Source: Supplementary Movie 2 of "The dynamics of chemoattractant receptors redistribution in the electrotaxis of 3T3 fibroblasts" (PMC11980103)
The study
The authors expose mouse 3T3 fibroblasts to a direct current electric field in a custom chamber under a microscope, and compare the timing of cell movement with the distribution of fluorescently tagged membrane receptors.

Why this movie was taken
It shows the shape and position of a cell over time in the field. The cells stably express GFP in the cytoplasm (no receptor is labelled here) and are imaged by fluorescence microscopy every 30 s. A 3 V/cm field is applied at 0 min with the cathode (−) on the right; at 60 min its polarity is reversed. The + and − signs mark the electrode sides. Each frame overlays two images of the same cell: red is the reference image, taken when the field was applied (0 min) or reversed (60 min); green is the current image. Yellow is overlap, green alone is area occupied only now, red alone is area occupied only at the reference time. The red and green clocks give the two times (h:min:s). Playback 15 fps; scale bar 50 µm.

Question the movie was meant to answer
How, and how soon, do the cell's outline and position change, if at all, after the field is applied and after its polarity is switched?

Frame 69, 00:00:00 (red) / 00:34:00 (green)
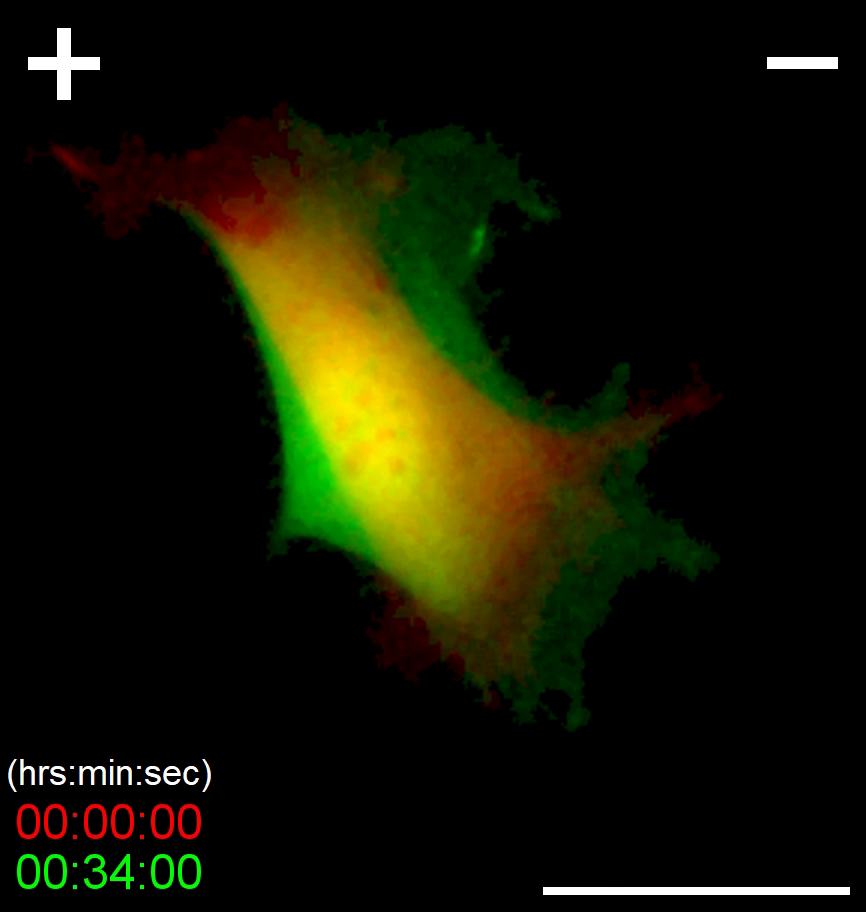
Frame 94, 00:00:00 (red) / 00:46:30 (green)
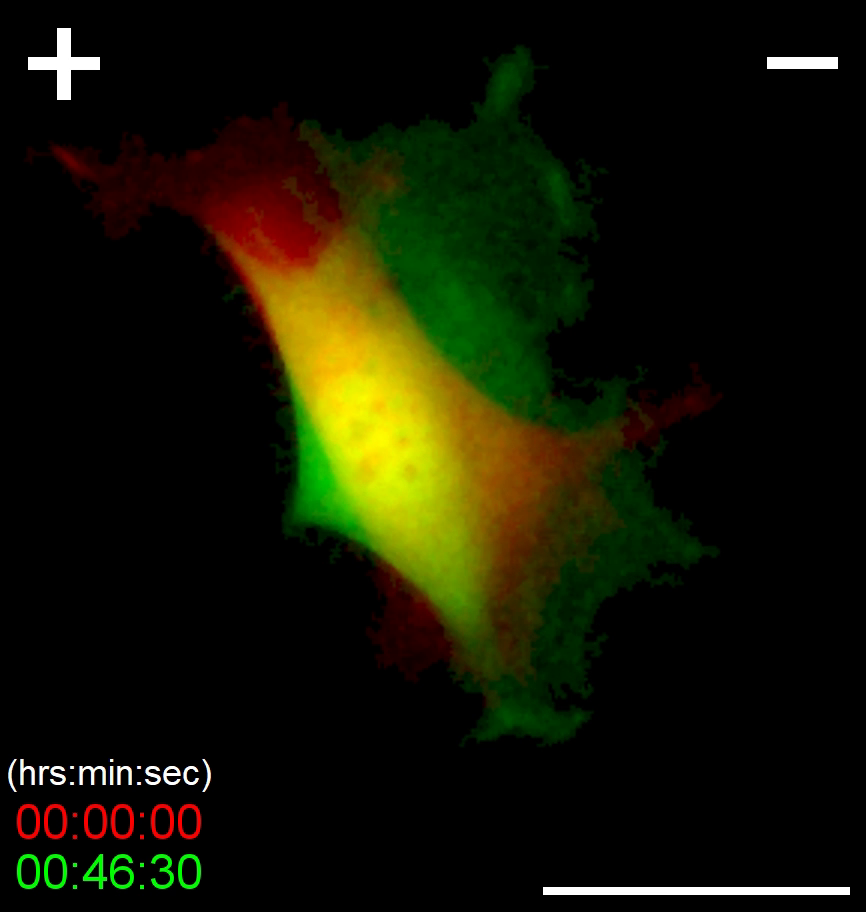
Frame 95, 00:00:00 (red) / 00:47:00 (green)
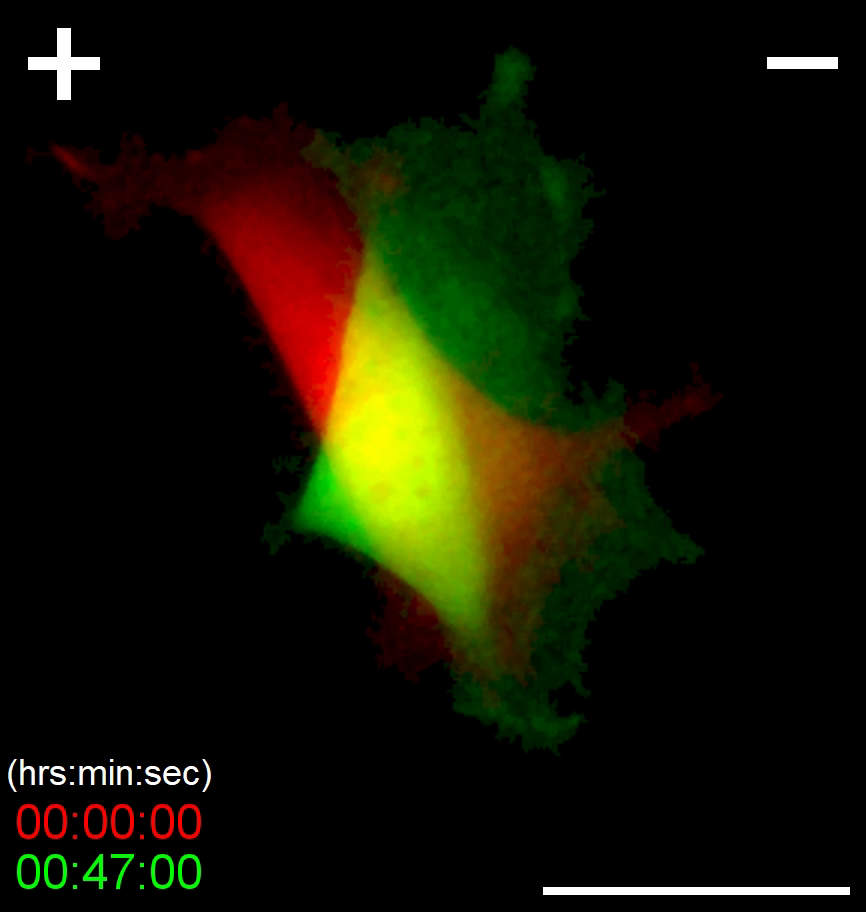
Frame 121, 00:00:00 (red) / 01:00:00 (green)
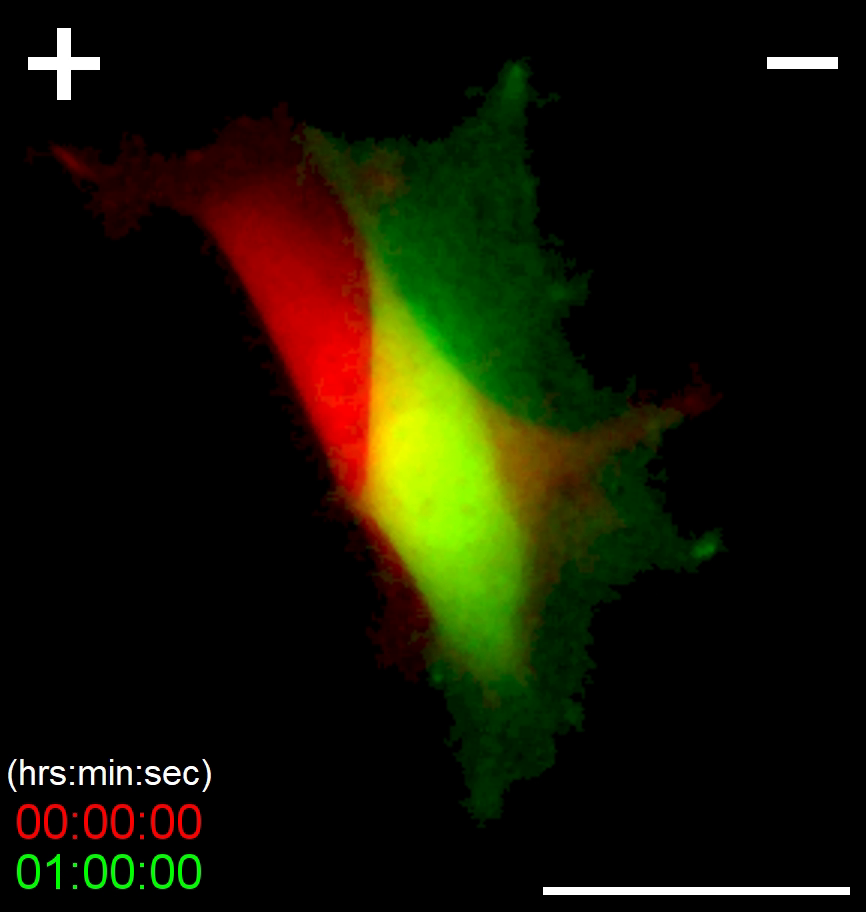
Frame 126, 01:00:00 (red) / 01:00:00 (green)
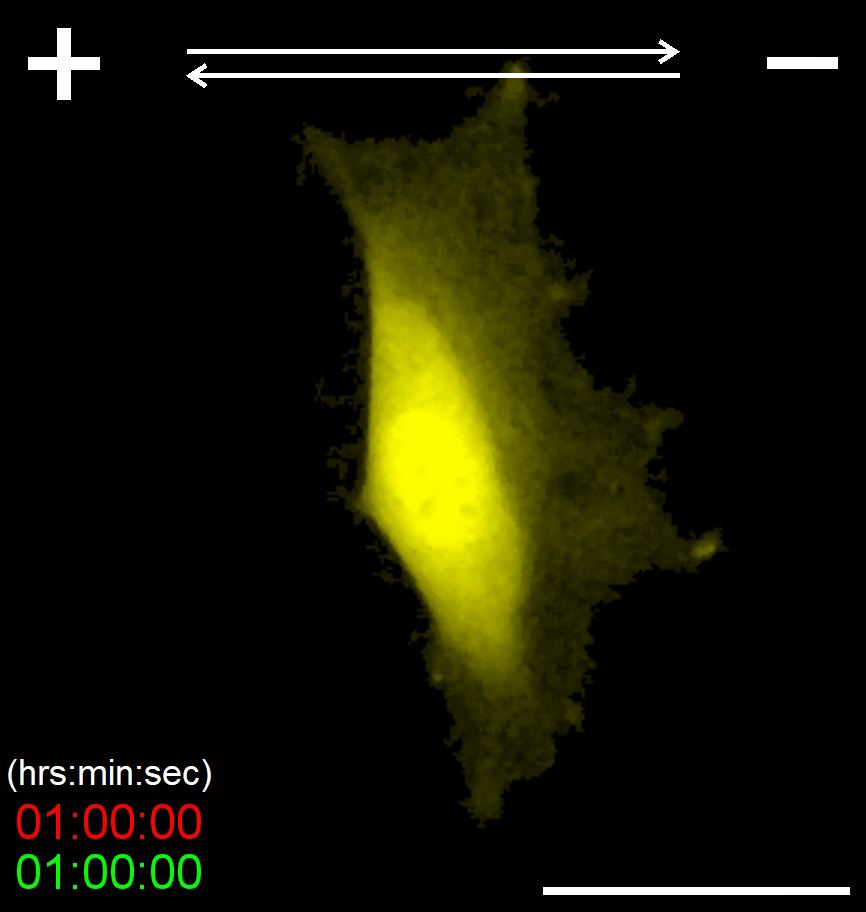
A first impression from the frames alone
A withdrawn process regrows along its old track. Seen: the process present at field onset shortens until much of its original outline is empty (about 34-50 min). It then extends again at about 53-57 min, overlapping the original outline in angle and reach, before shortening once more. A purely field-directed process need not repeat an oblique path. Known: fibroblasts leave matrix, adhesion remnants and retraction fibres on the substrate. Inference: the cell may be following a trail it laid down, so the field biases which side protrudes while substrate memory picks the exact path. The simplest alternative is that a thread too dim for the display's threshold never left and later refilled with cytoplasm.

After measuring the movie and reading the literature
Withdrawn cell process regrows along its old line
In one mouse fibroblast, a thin arm shrank back almost to its base for about ten minutes and then grew out again along nearly the same line, but the movie cannot show whether a substrate trail, a surviving faint thread or simply the same base guided it.

The deciding test, unmasked images or a membrane, adhesion or matrix label, cannot be run here, so the reader's substrate-memory idea stays open. The description itself holds, for 1 process in 1 cell. At field onset a slender process leaves the fibroblast about 29° above the field axis, between two cathode-side lobes. It lengthens, thins to a thread and withdraws. The emptied interval is about 39-49 min rather than 34-50: coverage of the old outline is at most 0.03 in sampled frames 81-93. From frame 100 it grows out over about 4.5 min, covers 0.86-0.89 of the old outline by frames 109-111, and falls to 0.46 at frame 121. It lies about 0.9-1.6 µm from the old axis. Refilling of the rotated old outline peaks at 0-10° (0.75-0.77) and drops to about a third by -20° and +30°. A brief extension follows the same line just after reversal.

What picks the line is untested. The display blanks pixels below about 16 grey levels and shows only the object connected to the cell; a neighbour appears only while it touches. The process was already a narrow thread before it vanished, and fragments trace its outline at frames 94 and 100. A surviving thread, a fixed adhesion, a matrix trail or the same base pointing the same way would look alike. I favour a persisting base or remnant, at about 55%. Movie 3 leaves F-actin-containing remnants on the glass, and a Movie 1 spike regrows from its stump.

Regrowth starts 1-3 min after the cell's rear snaps free between frames 94 and 95, losing 432 µm². That could be the trigger, but the counts are poor: regrowth followed 1 of 2 snaps seen (not in Movie 3), two other extensions had no snap before them, and the upper lobe shrank afterwards.

Memory measurements point both ways. Right after the snap, old cathode-side ground refilled more than new (0.31 against 0.035), largely because of this process. Over the whole first field period, old ground within 2 µm of the edge refilled less than new. No other movie shows a fully withdrawn process retracing its line (0 of 3).

The paper does not mention the event, and Fig. 4 skips from 30 to 60 min. The nearest paper I opened, PMC8257581, shows long-lived footprints guiding epithelial cells. What is left as new is a single fibroblast example in a field with no footprint shown, so I score it low.

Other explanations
1. Sub-threshold thread that never left and simply refilled (about 20%). For: blanking and connected-object display; thinning before loss; process median 28-30 grey levels against a floor near 16; arcs and holes along the old outline at frames 94 and 100. Against: the displayed edge advances outward over about 4.5 min and regains full width, so bulk cytoplasm did come back, not just a gain change. Raw images would decide.
2. Substrate memory, a deposited trail independent of remaining cell material (about 12%). For: path match within about 10-20°; brief third extension on the line; after the snap, previously held cathode-side ground refilled more (0.31) than new ground (0.035); over the first field period 4-8 µm from the edge 0.08 against 0.01. These favourable numbers come largely from this one process, the only deep regrowth site detected in that period. Against: no trail is imaged; at 0-1 µm 0.18 against 0.28 and 1-2 µm 0.07 against 0.15 (cathode side), about equal at 2-4 µm; anode side 0-1 µm 0.04 against 0.14.
3. Chance or geometry, a radial protrusion from the same notch between lobes (about 12%). For: one case; a fixed base makes a similar angle likely; a 72 µm² gain also appeared at the lower lobe, mostly on new ground. Against: rotation profile peaks at 0-10°, but pixels are not independent and n = 1.
4. Encoding or registration artefact (under 1%): progressive multi-frame motion.

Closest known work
Nearest opened: PMC8257581 (passages read). MDCK cells on 1D and 2D micropatterns leave fibronectin and laminin footprints that favour polarisation toward visited ground. Same: previously occupied ground can guide later movement. Differs: whole-cell motion over hours on patterns, epithelial cells, no field. Left as new: one fibroblast process in a field retracing its line after about 10 min, with no footprint shown.
PMC4167701 (passages read): fibroblast lamellipodia cycle over filopodia shaft adhesions, which mature under that cycling. Same: repeated protrusion at a persisting adhesion. Differs: 1-2 µm, under-a-minute cycles, no loss and later regrowth.
PMC5695906, PMC9091308, PMC10881163, PMC7617726 (abstract openings only, not opened): self-deposited laminin, EV trails, abrupt fibroblast tail retraction, retraction fibres and migrasomes. Retraction-induced spreading is recalled, not read; searches did not return it.

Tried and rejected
- Searching the emptied track for faint green: uninformative, because the display blanks dim pixels and disconnected objects.
- A movie-wide memory test: mixed, and against memory within 2 µm of the edge.
- Rear release as the main explanation: reduced to a possible trigger after counting 1 of 2 snaps, two extensions with no snap, and the shrinking upper lobe.
- A regrowth-event detector on all movies: repeated counts of the same sites, a guessed scale in Movie 3 and an assumed 20 µm bar in Movie 4, so counts are not used as rates.
- A first axis-tip measure ran along overlapping lamella; replaced by box coverage and ridge position.

